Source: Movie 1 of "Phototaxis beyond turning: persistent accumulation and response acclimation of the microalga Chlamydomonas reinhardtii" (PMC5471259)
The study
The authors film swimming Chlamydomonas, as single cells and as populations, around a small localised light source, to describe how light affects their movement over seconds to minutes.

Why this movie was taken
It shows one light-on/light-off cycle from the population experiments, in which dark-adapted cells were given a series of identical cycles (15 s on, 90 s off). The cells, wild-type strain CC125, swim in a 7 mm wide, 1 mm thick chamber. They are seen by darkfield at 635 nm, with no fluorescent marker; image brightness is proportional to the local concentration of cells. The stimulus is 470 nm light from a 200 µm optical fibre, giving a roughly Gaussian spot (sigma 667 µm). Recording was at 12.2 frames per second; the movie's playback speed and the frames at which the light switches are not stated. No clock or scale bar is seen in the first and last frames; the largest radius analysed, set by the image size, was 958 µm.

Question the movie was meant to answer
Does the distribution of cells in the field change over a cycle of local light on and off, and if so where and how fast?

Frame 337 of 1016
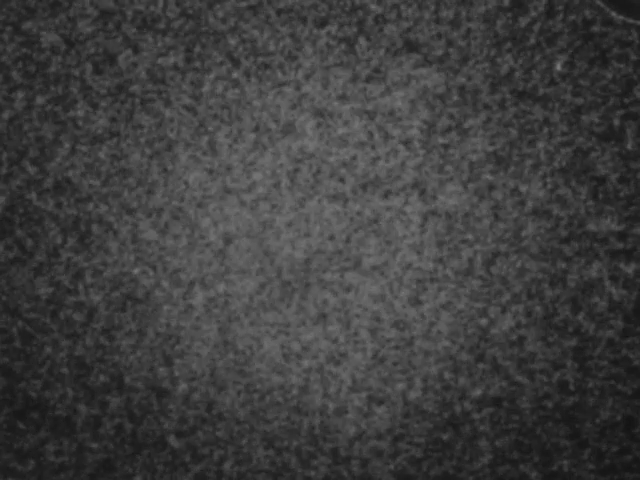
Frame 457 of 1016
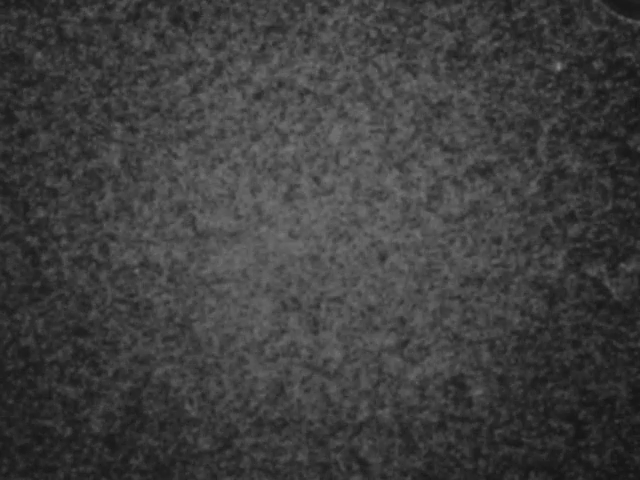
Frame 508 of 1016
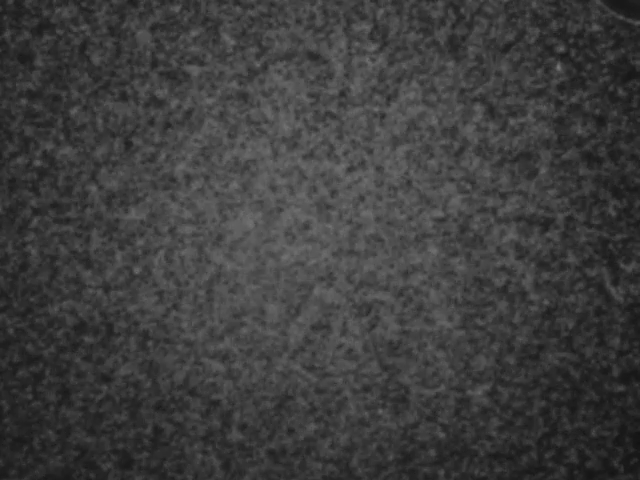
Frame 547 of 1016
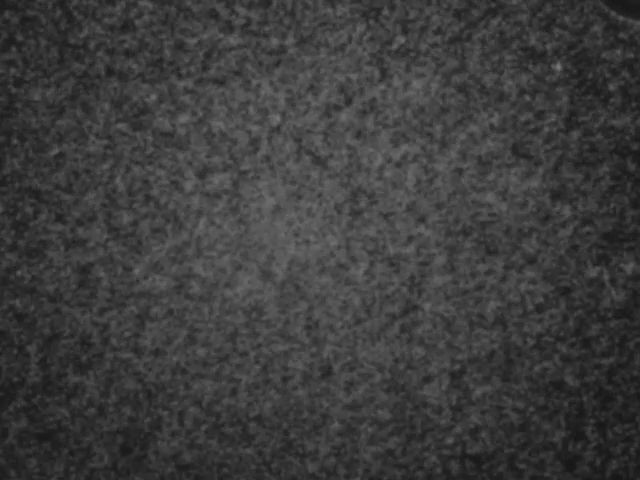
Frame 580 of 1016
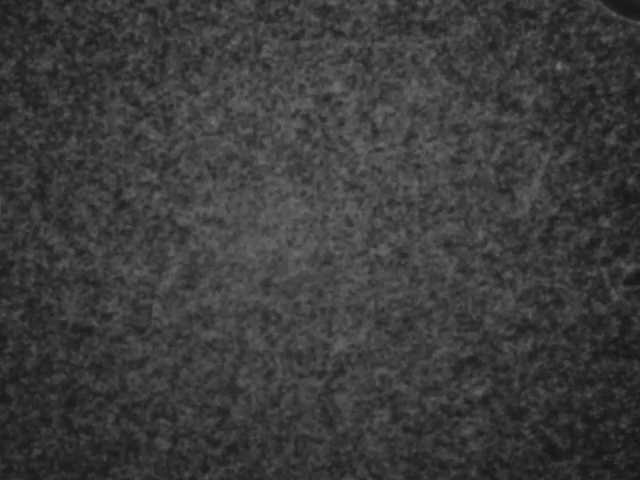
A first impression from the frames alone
Outward flow is near zero when the density gradient is steepest and becomes strongest later. Frames: near frame 380 the crowd is at its peak and its flanks are at their emptiest, yet the net speckle drift is about zero. Outward drift then strengthens through frame 508, and the fastest loss comes near frame 547, when the gradient is already shallower. Established: for simple diffusion the outward flux follows the gradient, so it should be largest near the peak once attraction has ended. Inference: the population carries memory. Cells that were inward bound may cross the middle and emerge together as an outward wave, a kind of ballistic echo of the light pulse. A slowly fading attraction that balances outward spread would also give this lag.

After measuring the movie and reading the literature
Algae seem to converge after light-off
In one film, a crowd of swimming algae showed no net outward flow when its edges were steepest, and it emptied fastest only after it had flattened, as expected if swimmers hold their heading for about ten seconds after the light stops steering them.

What is missing comes first. This is one light cycle in one movie, the lamp timing is not recorded, and single cells cannot be followed, so the cause is inferred.

Chlamydomonas gather around a blue spot while it is lit and then disperse. The reader noticed that dispersal lags behind the density gradient. This holds in 4 of 4 quadrants and at 5 of 5 radii. At 180 px, net flow is zero near frame 381, when the gradient is close to its maximum; outflow peaks near frame 537, after the gradient has about halved. Local speckle motion agrees: strongly inward in light, -0.02+/-0.03 at frame 385, and most outward at 513-609. Gain changes, splices and vignetting do not explain it.

Inward motion weakens from frame 260-270. If the lamp went off then, the crowd gained another 24-31%; if at frame 310, only 5-9%. In either case density falls outward across the slopes, so diffusion should have carried cells out.

The best explanation is that swimmers hold their heading. A flux that relaxes to the diffusive value with one time constant fits five radii together (tau 142 frames, R2 0.97), and fits started at frames 300 and 330 give nearly the same tau; a fading attraction with ordinary diffusion reaches 0.66. Speed from speckle predicts a diffusivity near the fitted one. Simulated persistent swimmers reproduce the rising flux-to-gradient ratio.

Several results count against a pure persistence account. The simulated outflow peaks early (465-489 against 541-589). Early frames alone do not predict later amplitudes. Tau varies from 117 to 206 with the starting frame. A mixed model fits slightly better (0.98), and a short persistence with a fade also gives the right peak time, although too little flux. My diffusivity is about a third of the published one. Some residual attraction is therefore likely.

The reader's ballistic echo is at most a component: reversal begins on the flanks, not at the centre, and about a third of simulated outflow at frame 480 is from cells that crossed without turning.

The paper plots the overshoot (Fig. 2a), attributes it to a depletion ring and calls the decay diffusive. Its integrated curve is fitted fairly well by diffusion once it starts from the peak. The movie offers a different reading of the peak itself. Long-lived headings in this species are known, so this is a new case of a known kind. Tracks of single cells with a lamp record would decide it.

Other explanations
1. Slowly fading attraction plus ordinary diffusion, alone: 0.2. For: the drift decay after frame 270 fits a 73-frame exponential, and the mixed fit retains a fading term. Against: joint R2 0.66, 0.70-0.88 with free amplitudes; simulated outflow peaks at 385-437 for 60- and 120-frame fades. Only one light strength was simulated for these cases.

2. Light actually off later (about 310): 0.2 as an added cause. It would shrink the overshoot to 5-9%, near the roughly 7% I read in Fig. 2a from its drawn OFF bar. It would not explain the late outflow peak: fits started at 300-330 still need tau 143-150.

3. Ballistic echo, inward cells crossing the middle and emerging as a wave, as main driver: 0.1. Against: flux reverses first mid-flank (373-377 at 140-160 px) and later near the centre (395-399 at 60-100 px), so no wave leaves the centre. In one simulation, at frame 480, 0.064 of 0.201 (32%) of outflow comes from never-turned cells that were inward-bound at light-off. It can be a component.

4. Depletion ring (the source's explanation of the overshoot): 0.1 here. Against: brightness falls outward across the slopes to 340 px, so diffusive flux would be outward. My own cylindrical version of the paper's model gives 0% overshoot and fastest loss at light-off; its minimum lies at 1.9 mm, not the published 1.1 mm, so this is not an exact copy.

5. Imaging artefact: under 0.05 (dark corner, flat-fielding, speckle drift).

6. Vertical or out-of-focus supply: 0.1 contribution, not testable in projection.

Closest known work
PMC5471259 (source, opened in full): nearest. Same: accumulation, overshoot, dispersal. Differs: explained by depletion ring and diffusion; no flux-gradient comparison, no persistence time. It cites ref. 35 for D=4.7e-4 cm2/s and sharp turns; ref. 35 was not opened. That it reports runs of about 10 s is my recollection, a lead only.

PMC11140416 (opened, keyword passages): nearest other paper. Confined single C. reinhardtii; wobblers stay ballistic for the whole observation of tens of seconds, synchros become diffusive after about 2 s. Same: long-lived headings. Differs: no light, no population flux. It also says Chlamydomonas motion deviates strongly from a simple persistent random walk, which counsels against reading too much into one tau.

PMC4992151 (opened, keyword passages): CC125 with colloids; relevant only for speeds of 41-82 um/s.

Not opened beyond search openings: PMC10742922 (telegrapher equation, theory), PMC7619487 (phototactic choice), PMC10319813 (ammonium chemotaxis).

Left as new: the measured delay of population flux behind gradient after a light pulse, in one cycle.

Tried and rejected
- Instantaneous diffusion: R2 below 0 at 5 of 5 radii.
- Fading drift plus diffusion: poorer fit, simulated peak too early.
- Outward echo wave: order of flux reversal is wrong.
- Vignetting: flat-fielding leaves timing and tau nearly unchanged.
- Gradient reversed by depletion: not seen to 340 px; my version of the paper's model gives no overshoot but does not reproduce its 1.1 mm ring.
- Finding light-off from a brightness step or a photoshock in speckle correlation: no clear event.
- Matching D to the published value: mine is about 3.5 times lower; scale, frame rate and fitting method unresolved.
- First simulation script stopped before its diffusion cases; rerun in a check.
- Literature: 8 searches found no direct precedent in algae; one full-text source and two papers by keyword were opened.

